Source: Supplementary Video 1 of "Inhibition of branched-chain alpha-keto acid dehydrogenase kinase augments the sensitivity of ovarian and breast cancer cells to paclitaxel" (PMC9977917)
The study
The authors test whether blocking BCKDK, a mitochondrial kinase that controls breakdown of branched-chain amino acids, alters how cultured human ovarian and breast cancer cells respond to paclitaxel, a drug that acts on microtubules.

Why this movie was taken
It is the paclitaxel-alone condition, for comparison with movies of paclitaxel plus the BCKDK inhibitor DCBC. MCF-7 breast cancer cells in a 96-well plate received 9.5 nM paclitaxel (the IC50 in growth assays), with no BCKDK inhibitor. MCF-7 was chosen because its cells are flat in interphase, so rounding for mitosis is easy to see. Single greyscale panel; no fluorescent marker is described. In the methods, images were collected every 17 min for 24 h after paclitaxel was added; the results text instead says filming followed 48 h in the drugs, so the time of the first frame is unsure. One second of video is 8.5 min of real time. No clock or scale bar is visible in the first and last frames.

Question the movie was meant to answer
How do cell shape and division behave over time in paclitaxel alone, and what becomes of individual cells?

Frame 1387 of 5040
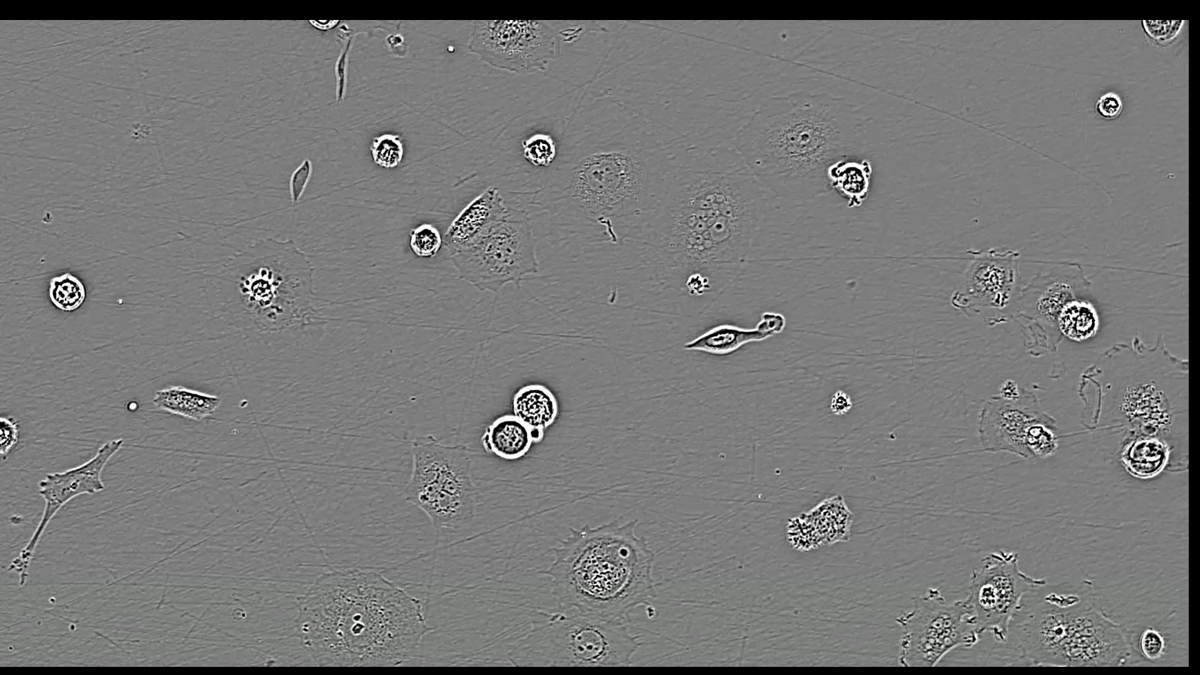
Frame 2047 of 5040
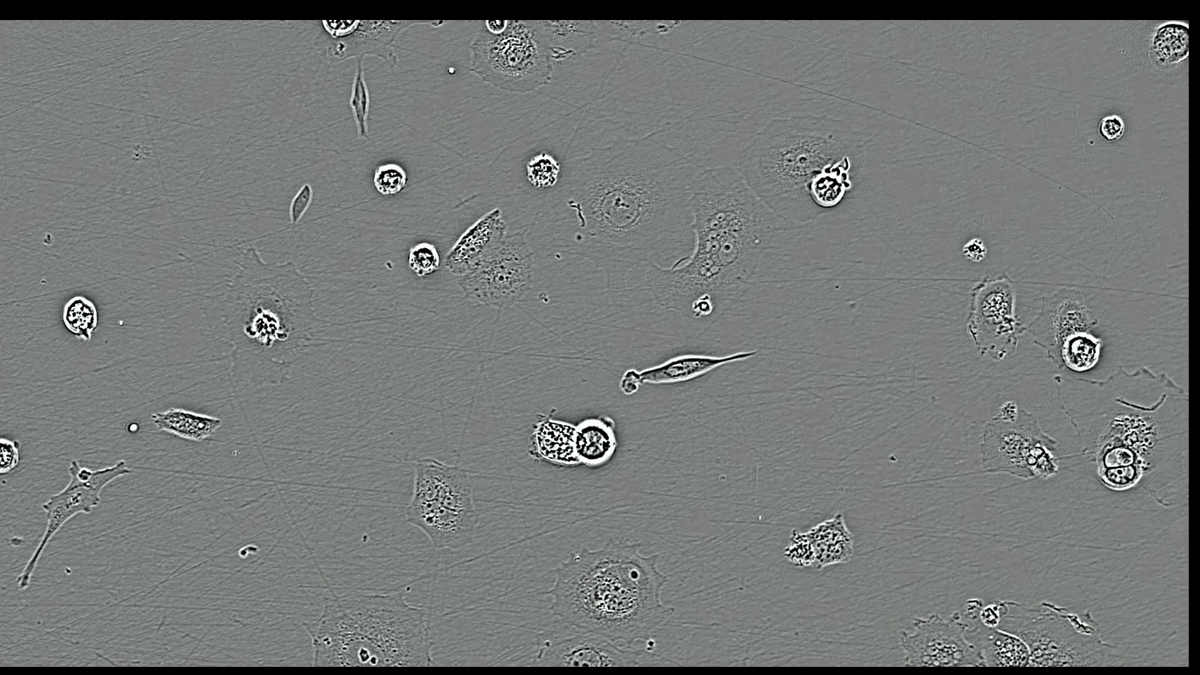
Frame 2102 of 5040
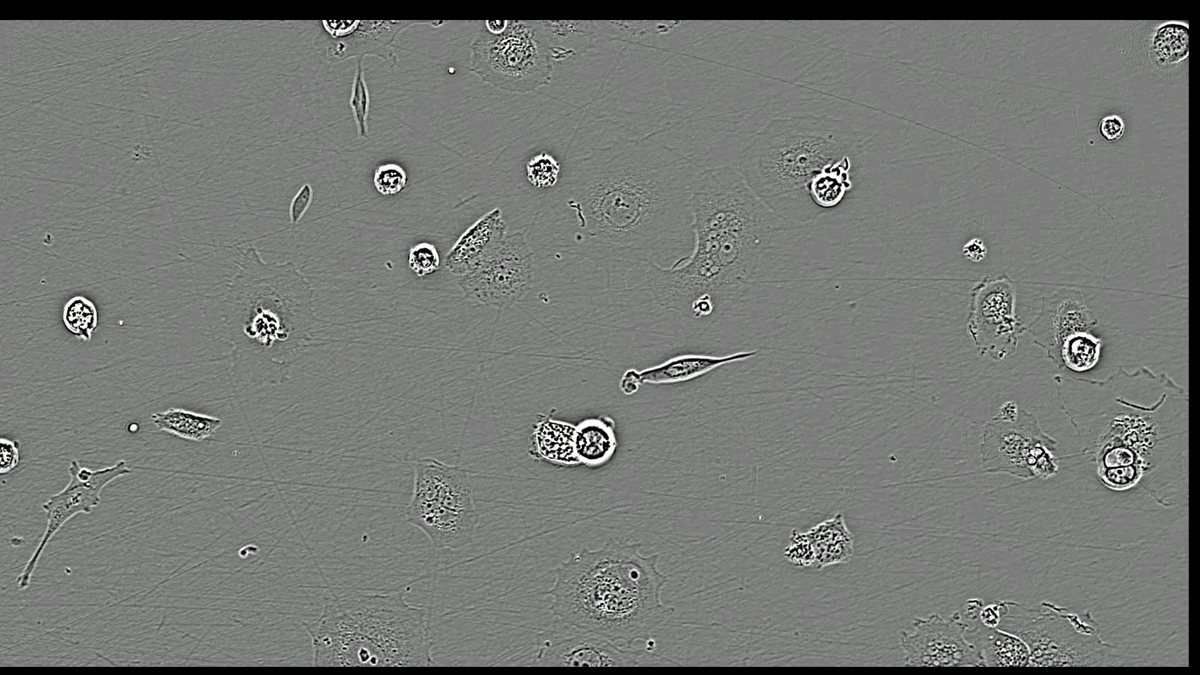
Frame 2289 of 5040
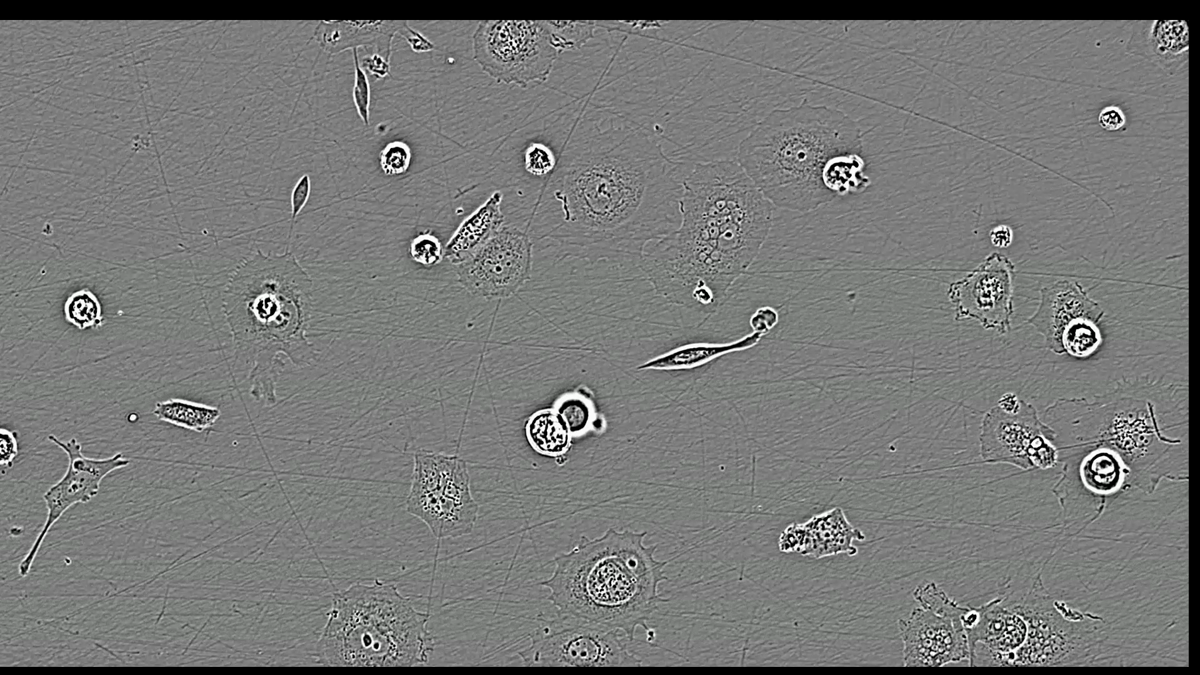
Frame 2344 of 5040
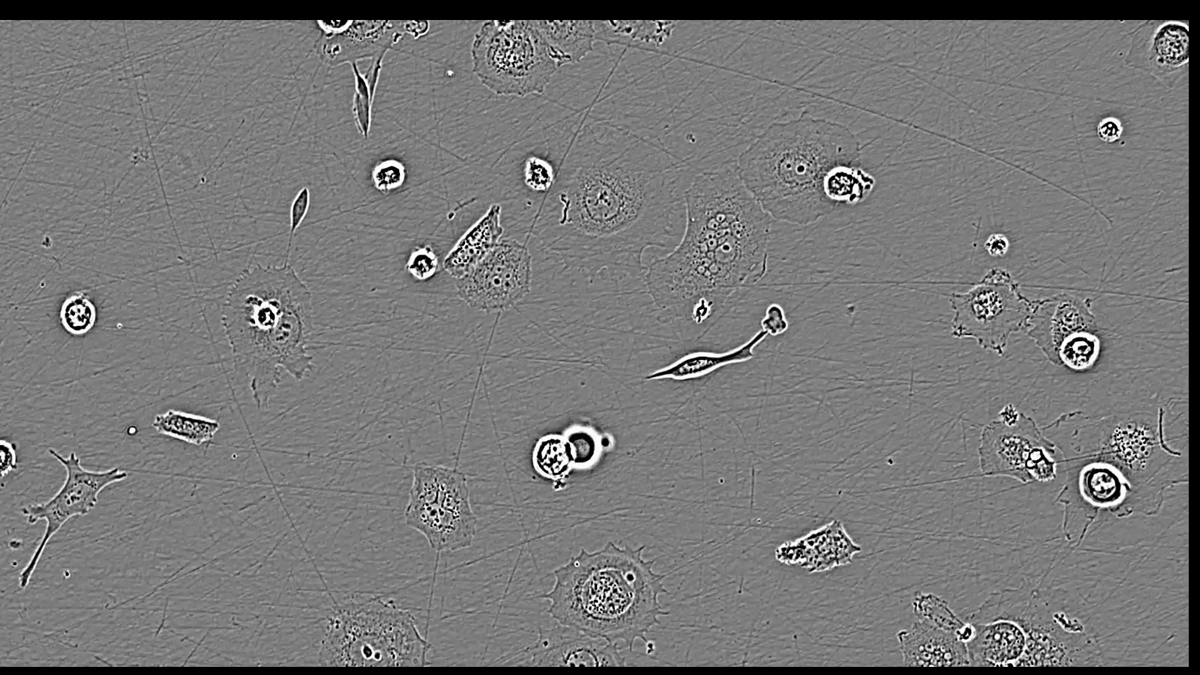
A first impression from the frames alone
A round cell may already have left mitosis: coarse contents appear before brief spreading and persist for about 14 h after it re-rounds. Seen: this cell turns from smooth to coarsely granular by about frames 1387-1713, spreads at about 1998-2141, re-rounds by 2283, and then stays round to the end with large dark clumps inside a distinct inner contour. The clumps rearrange between frames (for example 2854, 3140, 3853 and 4566). Inference: coarsening could mark nuclear reassembly into several micronuclei, or vacuolation, so it may have slipped at about 8-9 h and become a poorly adherent interphase cell. Its roundness would then not report mitotic arrest. This matters because the assay uses rounding as its sign of mitosis. Slow dying with vacuoles is an alternative, and identity is uncertain where the pair overlaps.

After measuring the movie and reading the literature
A round cell may no longer be dividing
In paclitaxel alone, one round breast cancer cell loses its smooth dividing-cell look after about six hours, half-spreads for about an hour, and then stays round for a further 13 hours with altered contents, so it may have left division although it looks round; no marker in the movie can prove this.

Paclitaxel holds dividing cells in mitosis, and this study reads that arrest from shape: round means arrested, flat means out. Had one round cell in the paclitaxel-alone movie already left mitosis? That cannot be settled here: there is no marker of DNA, nuclear envelope, cyclin B or viability.

The shape history is real, in one cell. The large cell arrowed at the start is smooth, with a thick bright rim, for about six hours. Between frames 1261 and 1387 its contents become evenly granular. The cell touching it stays smooth in the same images, which argues against a focus or contrast change. At about 9.4-10.2 h the granular cell becomes polygonal, its rim dims sharply and protrusions appear. By 10.5-10.8 h it is round again and stays so to the last image, about 13 h rather than 14. The pair overlap once, but texture and an attached bleb make a swap unlikely.

Slippage is the best explanation, at about 60%. The partner rounds at 4.5 h, stays smooth for about 12.5 h, then fragments, becomes granular and flattens. In one of four other movies, with the BCKDK inhibitor present, another cell follows the same order and re-rounds. Slow dying is the main rival and may also follow slippage.

Several measurements do not help. A texture ratio fell at the change and later returned to early values, so clump growth rests mainly on the pictures; late halo width matches early width. The clumps move no more than image-to-image change in the smooth partner. The inner contour is a ring that smooth round cells also have. Micronuclei are not shown.

The paper names the class 'rounded, flattened, re-rounded' but draws none in paclitaxel alone. None of its 100 mapped tracks matches this cell, so it was either unscored or scored as round throughout. None matches the partner, which visibly leaves the round state although the text says 0 of 100 did. The paper's own figure and map show some paclitaxel-only cells flattening, and one mapped cell re-rounding. Against frequent slippage, Fig. 6a reports no multinucleate MCF-7 cells in paclitaxel alone.

Slippage from paclitaxel arrest into multinucleate cells is known (PMC5711930), and interphase cells can round when adhesion falls (abstract). What is left is one example of half-spreading then long re-rounding: a caution about scoring arrest by shape, not evidence that the paper's counts are wrong.

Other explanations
1. Slow dying or vacuolation as the sole explanation: about 25%. For: contents clump and the cell never re-spreads; a left-edge round cell shows dark clumps inside a dark ring already at frame 1. Against: brief spreading, protrusions up to 3304, outline intact to the last image. Death after slippage fits both this and the best reading.
2. Still mitotic throughout, with texture changed by height or cortex: about 10%. For: texture is not a cell-cycle marker, and halo width and texture ratio return to early values. Against: spreading at 2044-2107.
3. Second mitosis from about 10.5 h: about 3%. Against: the smooth look does not return, and only about 4 h had passed since the texture change.
4. Cell-in-cell: under 1% for this cell, whose partner stays outside. A different right-edge round cell holds large round bodies (1387-2107); not pursued.
5. Focus, contrast or identity swap: about 1-2% (partner is an in-frame control).

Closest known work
PMC9977917 (opened, source): nearest. Same movie, same fate class; treats roundness as arrest and draws zero of this class in paclitaxel alone.
PMC5711930 (opened, passages; nearest outside paper): slippage from paclitaxel arrest in HeLa and breast lines yields multiple nuclei and micronuclei, with H2B-GFP and mitotic markers and Aurora B inhibition as trigger. The passages returned do not describe prolonged re-rounding.
PMC7847029 (opened, passages): paclitaxel- or metaphase-blocked MCF-7 cells are round and lack protrusions; no slippage or re-rounding in those passages.
Abstract openings only: PMC3006339, PMC4868679, PMC7893169 (slippage versus death in arrest); PMC10165398 (interphase cells can round after partial loss of adhesion); PMC10104879 (mitotic cells do not reinforce adhesion).
Left as new: one example of partial spreading then about 13 h of re-rounding in paclitaxel alone. Search was limited and mostly by abstract.

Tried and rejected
Focus/contrast artefact: rejected by the in-frame partner. Identity swap at 1927: judged unlikely. Clump motion as proof of life: failed, no different from the partner. Coarse/fine ratio as a monotonic marker of coarsening: failed, it fell at onset and later returned to early values. Reading clumps as micronuclei: not resolvable. Automatic segmentation was confounded by blebs and merging, and replaced by hand-seeded fits. Automatic tracking of the MOESM4 cell jumped to a neighbour, discarded for hand-seeded fits (the fit near 3367 is unreliable). The wider claim that roundness scoring inflates the paper's arrest figure was dropped: one cell cannot show it.

